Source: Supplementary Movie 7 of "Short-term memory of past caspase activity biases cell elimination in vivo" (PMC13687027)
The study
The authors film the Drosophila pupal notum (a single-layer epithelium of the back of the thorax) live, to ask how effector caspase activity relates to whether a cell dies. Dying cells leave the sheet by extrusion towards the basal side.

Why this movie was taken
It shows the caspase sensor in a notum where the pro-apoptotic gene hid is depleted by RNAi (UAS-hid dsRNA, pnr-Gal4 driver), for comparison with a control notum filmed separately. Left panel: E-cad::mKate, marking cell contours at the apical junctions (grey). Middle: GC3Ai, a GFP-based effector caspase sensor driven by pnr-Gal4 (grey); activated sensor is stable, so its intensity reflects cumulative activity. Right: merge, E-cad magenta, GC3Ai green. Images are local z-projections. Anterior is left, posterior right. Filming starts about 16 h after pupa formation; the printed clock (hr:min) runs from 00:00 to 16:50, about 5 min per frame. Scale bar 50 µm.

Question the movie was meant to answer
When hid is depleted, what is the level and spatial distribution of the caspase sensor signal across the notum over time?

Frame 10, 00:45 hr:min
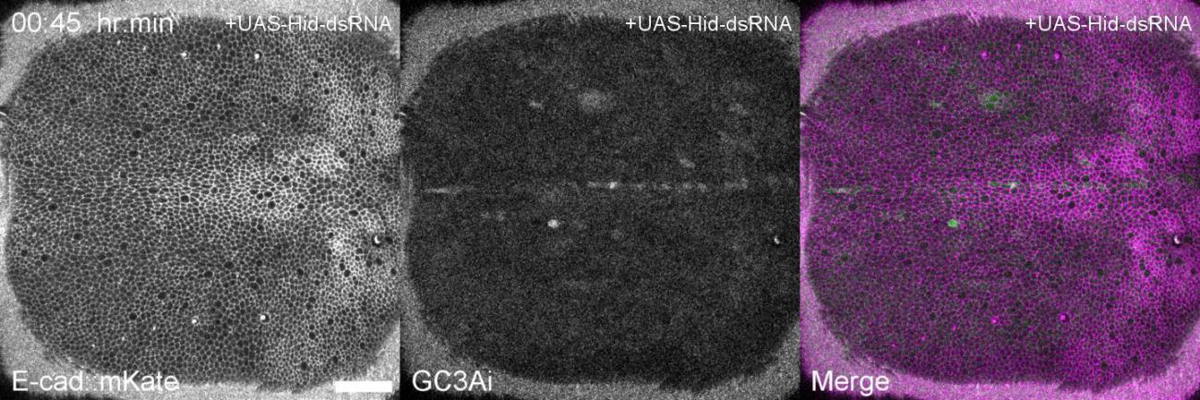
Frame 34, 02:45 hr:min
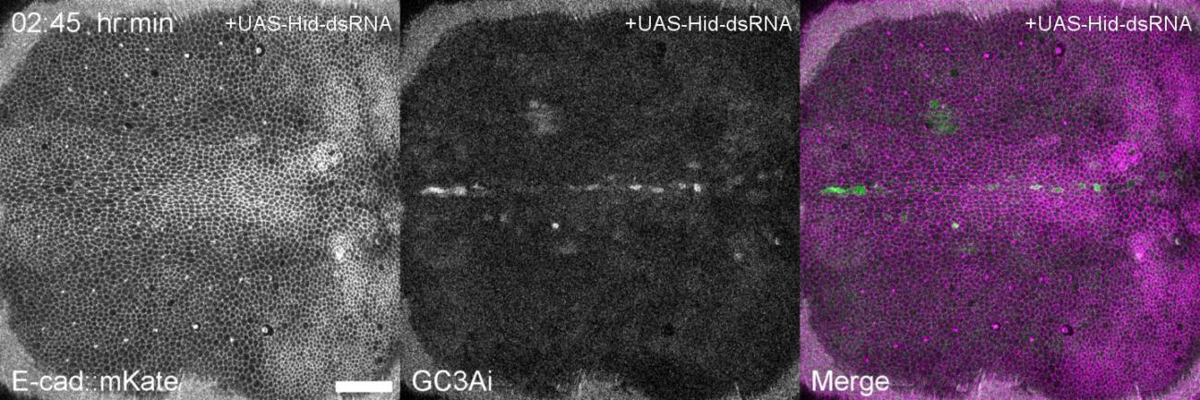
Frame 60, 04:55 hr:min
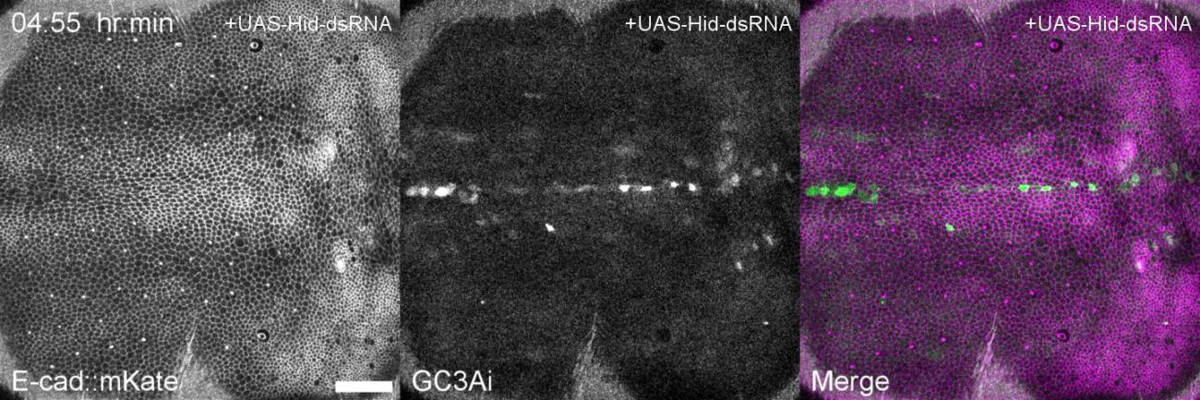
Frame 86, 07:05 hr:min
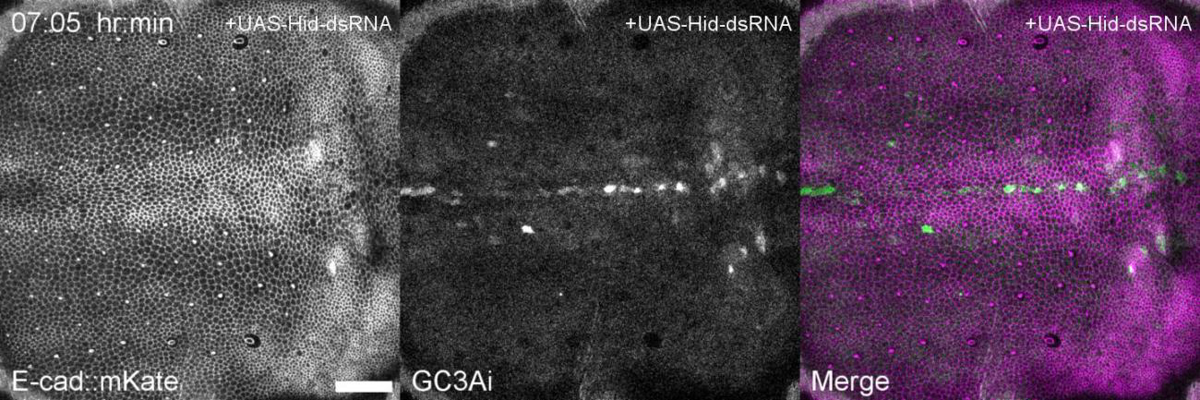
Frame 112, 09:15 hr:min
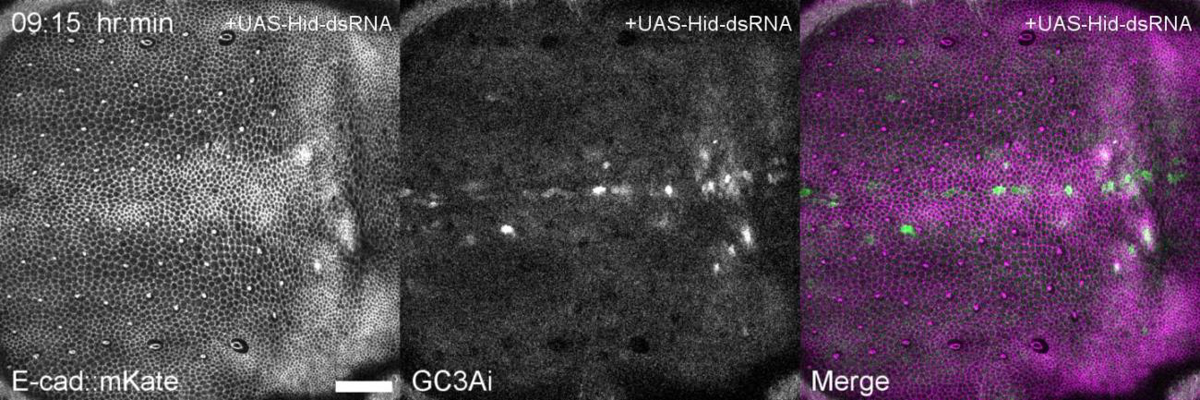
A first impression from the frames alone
A caspase-positive cell divides, and its descendants stay in the sheet for almost 16 h, staying strongly positive. Seen: a cell already GC3Ai-positive at 00:00 rounds at 00:50-01:00 and splits at about 01:05. Its descendants form a bright patch that can be followed to 16:50 and ends over at least two open apices. Known: activated GC3Ai is stable, so this proves past effector activity in the lineage, not continuous activity. Inference: because division should dilute inherited sensor and the patch later grows brighter, some activation probably recurs after mitosis. That would be repeated sublethal activity rather than the remnant of one pulse.

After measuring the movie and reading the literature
Caspase-marked cell divides, and its daughters persist
In a fly pupal skin with less of a death gene, a cell already carrying a death-enzyme signal divides and its marked patch lasts almost 16 hours; it later doubles in brightness, but that rise was seen after only one of five followed divisions.

Cells that switch on apoptotic enzymes do not always die. The first reader saw one such cell, in a notum depleted of hid, divide and leave bright descendants for almost 16 h, and inferred renewed caspase activity.

Two tests come out weak or cannot be run. No raw stack or inert co-reporter exists, so the cause of brightening is untested. And for frames 15-60 no open apex can be resolved beneath the patch in 38 of 46 frames, more often than at shifted positions.

The sighting itself holds. The positive cell rounds up in frames 10-13 and elongates in frame 14, with the matching mitotic apex in E-cad, and both halves carry sensor. The patch is followed without a jump, far from other bright cells, and from frame 76 to the end it covers about two apices in every frame. The simplest account is that the daughters stayed and reopened.

The interpretation needs narrowing. Division does not dilute concentration, and neither concentration nor the pair's total fell. Between frame 20 and about 57 brightness climbs to the display ceiling and doubles at matched patch area while surroundings are flat. The authors read such a rise as current activity, with active caspase lasting under 30 min, so continued activity is the best inference, at about 0.6. But the apices are hidden during those same hours, so depth could contribute, and after frame 60 clipping hides everything.

The counts are sobering. Positive cells dividing with positive daughters occurs in 5 of 5 lineages followed: 2 here to the end, 3 in the control Movie 1 part-way. Brightening afterwards occurs in 1 of 5. The second lineage here brightened before dividing and then slowly faded. Division is not shown to restart caspase.

What is odd is the apex. In frames 15-45 E-cad over the patch exceeds all 1,122 shifted placements and most of 53 negative divisions; later it is ordinary. This might be an aborted elimination or a failed sensory-organ fate. It is one lineage, and the second shows nothing like it.

The paper reports surviving caspase-positive cells and mentions division only for dying cells; Supplementary Figs 1 and 2 show no sister pairs, and Fig. 3B could not be opened. CasExpress already showed that caspase survivors leave progeny. This is a live example of a known kind.

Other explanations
(a) Depth, packing or expression change in the maximum projection (about 0.25). For: the rise coincides with unresolvable, E-cad-rich apices; the rounding rise 118 to 146 that reverses to 124 is of this type; no inert marker. Against: signal stays high after apices reopen, and summed signal then goes up.
(b) Leftover of one earlier pulse or late maturation (about 0.12). For: long-lived sensor. Against: about 3 h of rise; surviving control cells often fall within 2 h (Supplementary Fig. 2E).
(c) Track replaced by a cell below the sheet (about 0.05). For: no apex in 38 of 46 frames. Against: no jump, isolated patch, and two apices reappear beneath the same patch.
(d) Failed sensory-organ cell spared by hid RNAi (about 0.1, overlaps the main account). For: beside a bristle, and E-cad in frames 15-45 exceeds every one of 1,122 shifted placements and the 90th percentile of 53 negative divisions. Against: no bristle forms, E-cad normal later.

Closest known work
Nearest: PMC4865370 CasExpress (opened, passages): fly cells that survive caspase-3 activation leave many progeny. Same: survival then proliferation. Differs: heritable genetic label, no live division of a positive cell.
PMC13687027 source (opened): same tissue and sensor, surviving positive cells; no lineage through mitosis.
PMC10770159 XPAC (opened, passages): irradiated disc cells with past caspase activity form clones of 4-30 cells by 48 h; X-rays, fixed tissue.
Not opened, abstract or opening only: PMC4355673 CaspaseTracker, PMC7664998, PMC9233712, caspase-driven apical constriction in the notum.
Left as new: a live view of a sensor-positive cell dividing in the hid-depleted notum, and one lineage whose E-cad-rich, unresolvable apices reopen.

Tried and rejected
Rise as a general result of division: rejected. Lineage 2 rose from 55 to about 195 BEFORE dividing (frame 73), then fell slowly to 154 (partly clipped). Control A went 248, 230, 167; B 192, then 161-205 to frame 65; C 222, 235, 169. In a check, of 10 automatic rounding events, 2 are moving blobs without mitosis, 2 are faint and diffuse, 1 (30,193) is unclear, and 5 look like positive mitoses; of the 3 not followed, (71,190) and (135,104) look dimmer later and (57,190) merges with neighbours. By eye only.
Constriction as general: rejected; lineage 2 has 1.6-2.1 apices after division and none missing.
Dilution as evidence, and mitotic brightening as activation: rejected. Tissue-wide gain drift: rejected.
Midline brightening in non-dividing cells: not usable as a control, as tracks jumped or merged.
Peculiar to hid RNAi: rejected for division while positive.

